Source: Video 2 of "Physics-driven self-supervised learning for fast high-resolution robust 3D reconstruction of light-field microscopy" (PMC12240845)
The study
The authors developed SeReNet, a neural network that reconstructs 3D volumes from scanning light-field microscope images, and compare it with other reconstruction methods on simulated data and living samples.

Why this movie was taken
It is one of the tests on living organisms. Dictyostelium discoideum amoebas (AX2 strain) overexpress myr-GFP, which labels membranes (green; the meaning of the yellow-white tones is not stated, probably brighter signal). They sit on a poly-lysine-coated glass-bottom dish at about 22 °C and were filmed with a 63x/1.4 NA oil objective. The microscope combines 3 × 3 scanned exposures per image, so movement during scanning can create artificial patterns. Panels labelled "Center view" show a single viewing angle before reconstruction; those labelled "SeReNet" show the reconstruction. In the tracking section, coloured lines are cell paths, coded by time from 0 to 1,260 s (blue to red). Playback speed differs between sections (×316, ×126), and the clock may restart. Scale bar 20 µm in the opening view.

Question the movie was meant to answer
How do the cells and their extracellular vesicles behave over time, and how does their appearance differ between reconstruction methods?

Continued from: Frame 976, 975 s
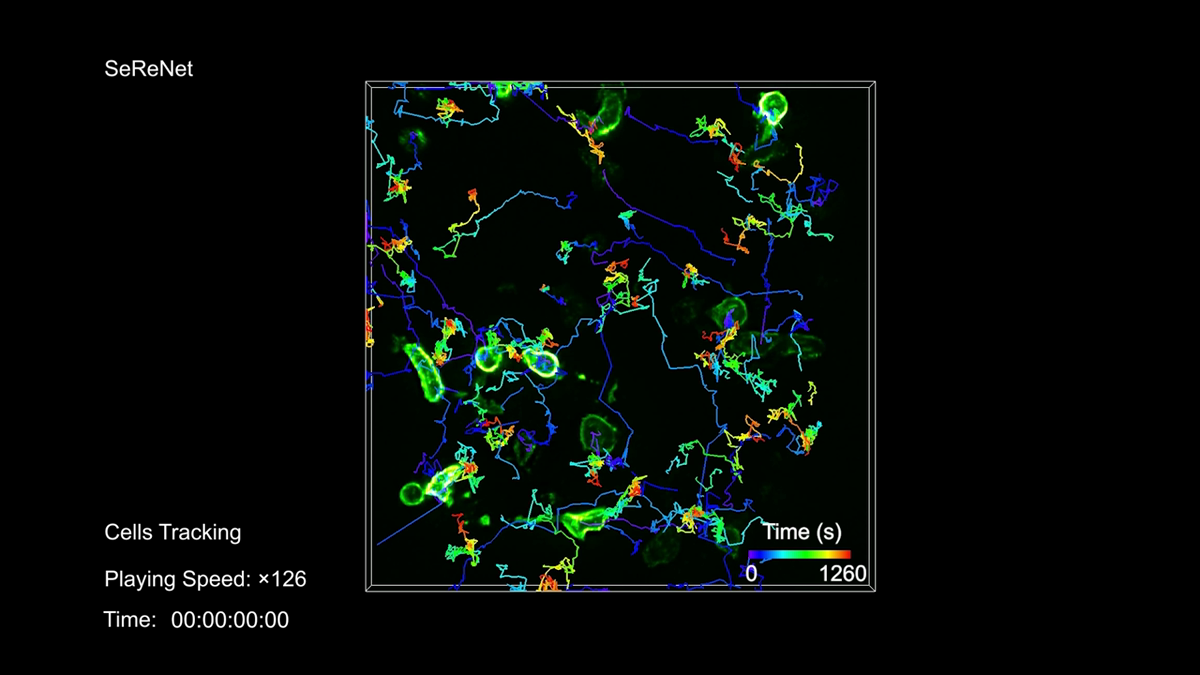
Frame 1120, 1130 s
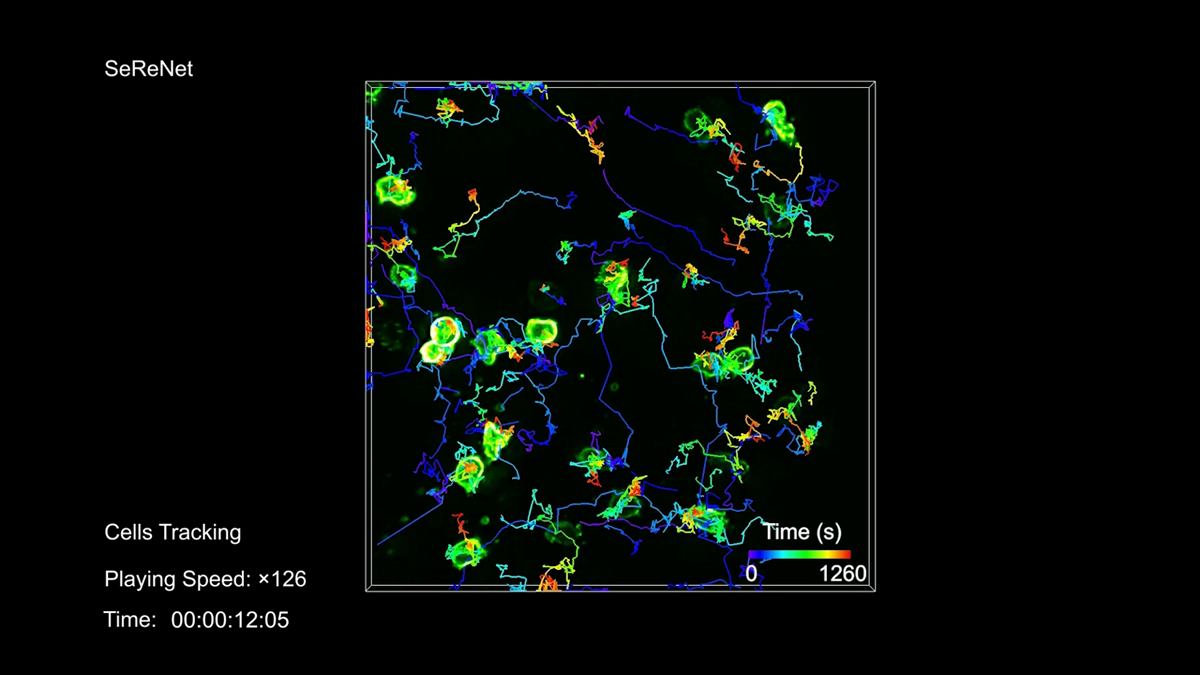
Over these 12 minutes most amoebas slow and settle, which now supports the slowdown I had inferred from the paths. Up to about 6 min, elongated cells change place quickly and several leave; in the unreconstructed view, outlines 38 s apart overlap by about 37% before 6 min and 57% between 10 and 12 min. A long cell at the upper-left edge at 8:03 has compacted by 10:04 and stays there. Most settled cells sit on the knots, still changing outline, so these knots are probably real cells whose competing pseudopods give little net movement. The slowdown is not uniform: a bright cell near the upper-right corner ends within about a cell length of where it began.

The dim elongated body right of the middle is two cells end to end. They are apart by 0:45; one moves off while the other fades, probably leaving focus. They may be daughters or neighbours, as no furrow or bridge is visible.

The touching bright pair is separate at 6:02 and meets by 8:03, so it formed by encounter rather than a recent division; whether the cells adhere remains unknown. The larger shed body and the small dot near the middle keep their places, so the tracked displacements are not stage drift.

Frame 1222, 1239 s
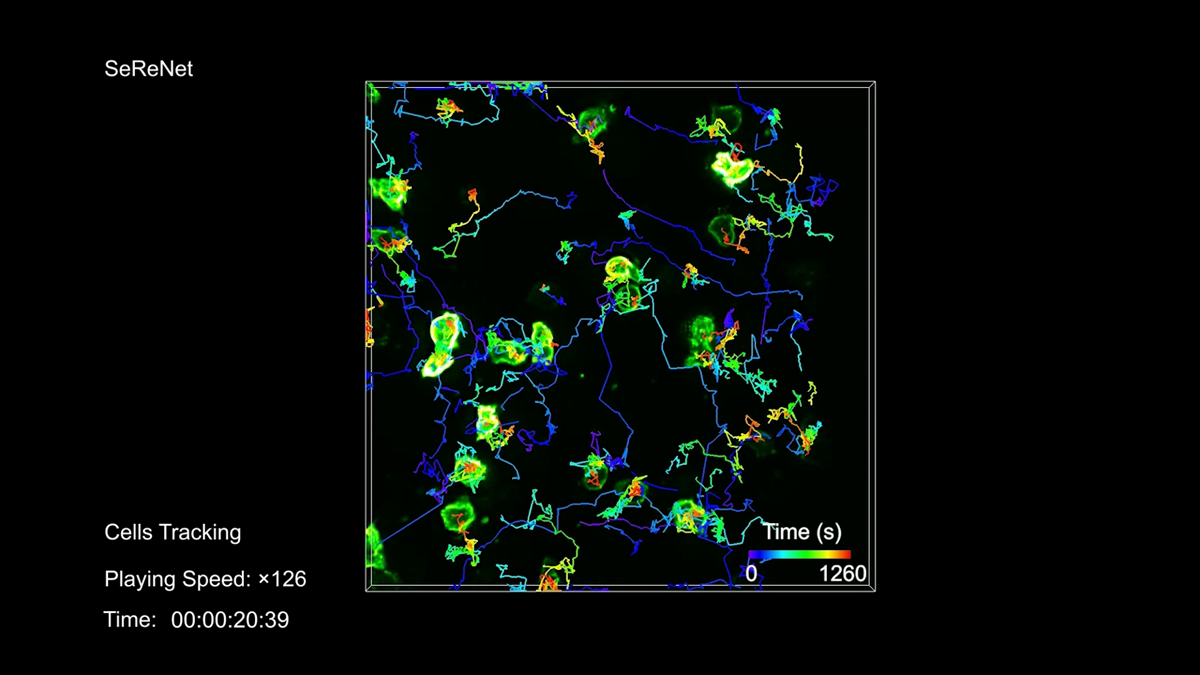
The amoebas have not all settled: most keep reshaping on the spot, but a few are still crawling. The bright upper-right cell descends until about 16:22, then swings toward the field's middle, covering roughly a cell length by 17:53 before slowing. A cell entering at the upper edge is elongated from 14:52 to 17:53, then backs up and rounds by 20:39. Both movements follow their yellow-to-red late tracks, so these segments record real crawling. Losing one front and building another elsewhere could explain the turn and the reversal, but actin was not imaged.

Near the middle, a dim cell accompanies a bright one throughout. It lies on one side at 12:34, below at 13:04 and on the far side at 14:05, then stays beneath it. It is a separate neighbour rather than a daughter: the unreconstructed view showed the two apart at about 9 min, before they touched at 10:06. Repeated contact with changing position suggests weak or no adhesion. The bright pair stays together from 12:05 to 20:39, suggesting some adhesion or simply little motility. The small free dot still holds its place but dims, and the moving cells leave no obvious new trail, so shedding is not inevitable.

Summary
Dictyostelium amoebas crawl by extending a front and pulling a rear free. Here that cycle also leaves myr-GFP-labelled membrane on the dish. At 0:00 on the clock a cell trails a wavy thread about 18 µm long, labelled a retraction fibre in the movie. It has parted by 0:06; within about 90 s the far piece has shortened into a round body about 3 µm across and the rest has broken into dots. These stay put while cells move, so they are detached and probably stuck to the poly-lysine.

A bright cell crosses them at about 4 min, leaves them in place and lays a second fibre, which also breaks into dots. A dimmer cell then visits twice. At 10:11–10:17 its margin is notched around the round body, at 10:48 a bright round spot lies inside its outline, and after it crawls on the body and most nearby dots are gone. Uptake is therefore very likely. A larger body, already free at 0:00, is touched several times and is still present after 20 min.

Meanwhile most cells change from long, fairly straight runs to reshaping nearly on the spot, although a few still crawl after 16 min.

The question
The movie answers most of it. Trail release, breakup and vesicle immobility are clear (clock 0:00–1:30; notes at 537 s and 756 s). Pickup by a second cell is strongly supported by the notched margin and the spot inside the outline, seen in both reconstructions; without a side view, carriage on top of the cell is not excluded. The larger body's parent was never seen.

Both reconstructions place the strand and free bodies alike. SeReNet shows smoother cell edges (373 s) and a thinner strand. At 0:12 (601 s) iterative tomography spreads a dotted grid above the trail, and SeReNet leaves weaker stripes. Motion during scanning explains much of this difference, but no independent reference shows which fine detail is true.

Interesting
1. The same round body is left by one cell that covers it (4:12) and by the dim cell on its first visit, then taken on the second (10:48). Covering is therefore not sufficient; cell state, how firmly the body is stuck or chance cup formation could decide. The outcomes are clear, the cause is a guess. Mixing cells with differently coloured membranes, adding a pH-sensitive cargo dye and varying the coating would test it.

2. Most cells lose persistent motion within about 10 min: outlines 38 s apart overlap by about 37% before 6 min and 57% between 10 and 12 min. Stronger adhesion, light stress or loss of a dominant front could cause this. I am fairly sure of the slowing, not the cause. Varying light dose and coating, with an actin reporter, would separate these.

3. A dim body about 35 µm long, right of the middle of the field at 0:00 (254 s), is resolved by both reconstructions into two outlines end to end (328 s), which are apart by 0:45 (section at 1130 s). Their similar size and dimness would suit daughters just after division, but two neighbours parting would look the same, and no furrow or bridge is visible. Confidence in division is low. An earlier start, with nuclear and myosin II markers, would distinguish them.

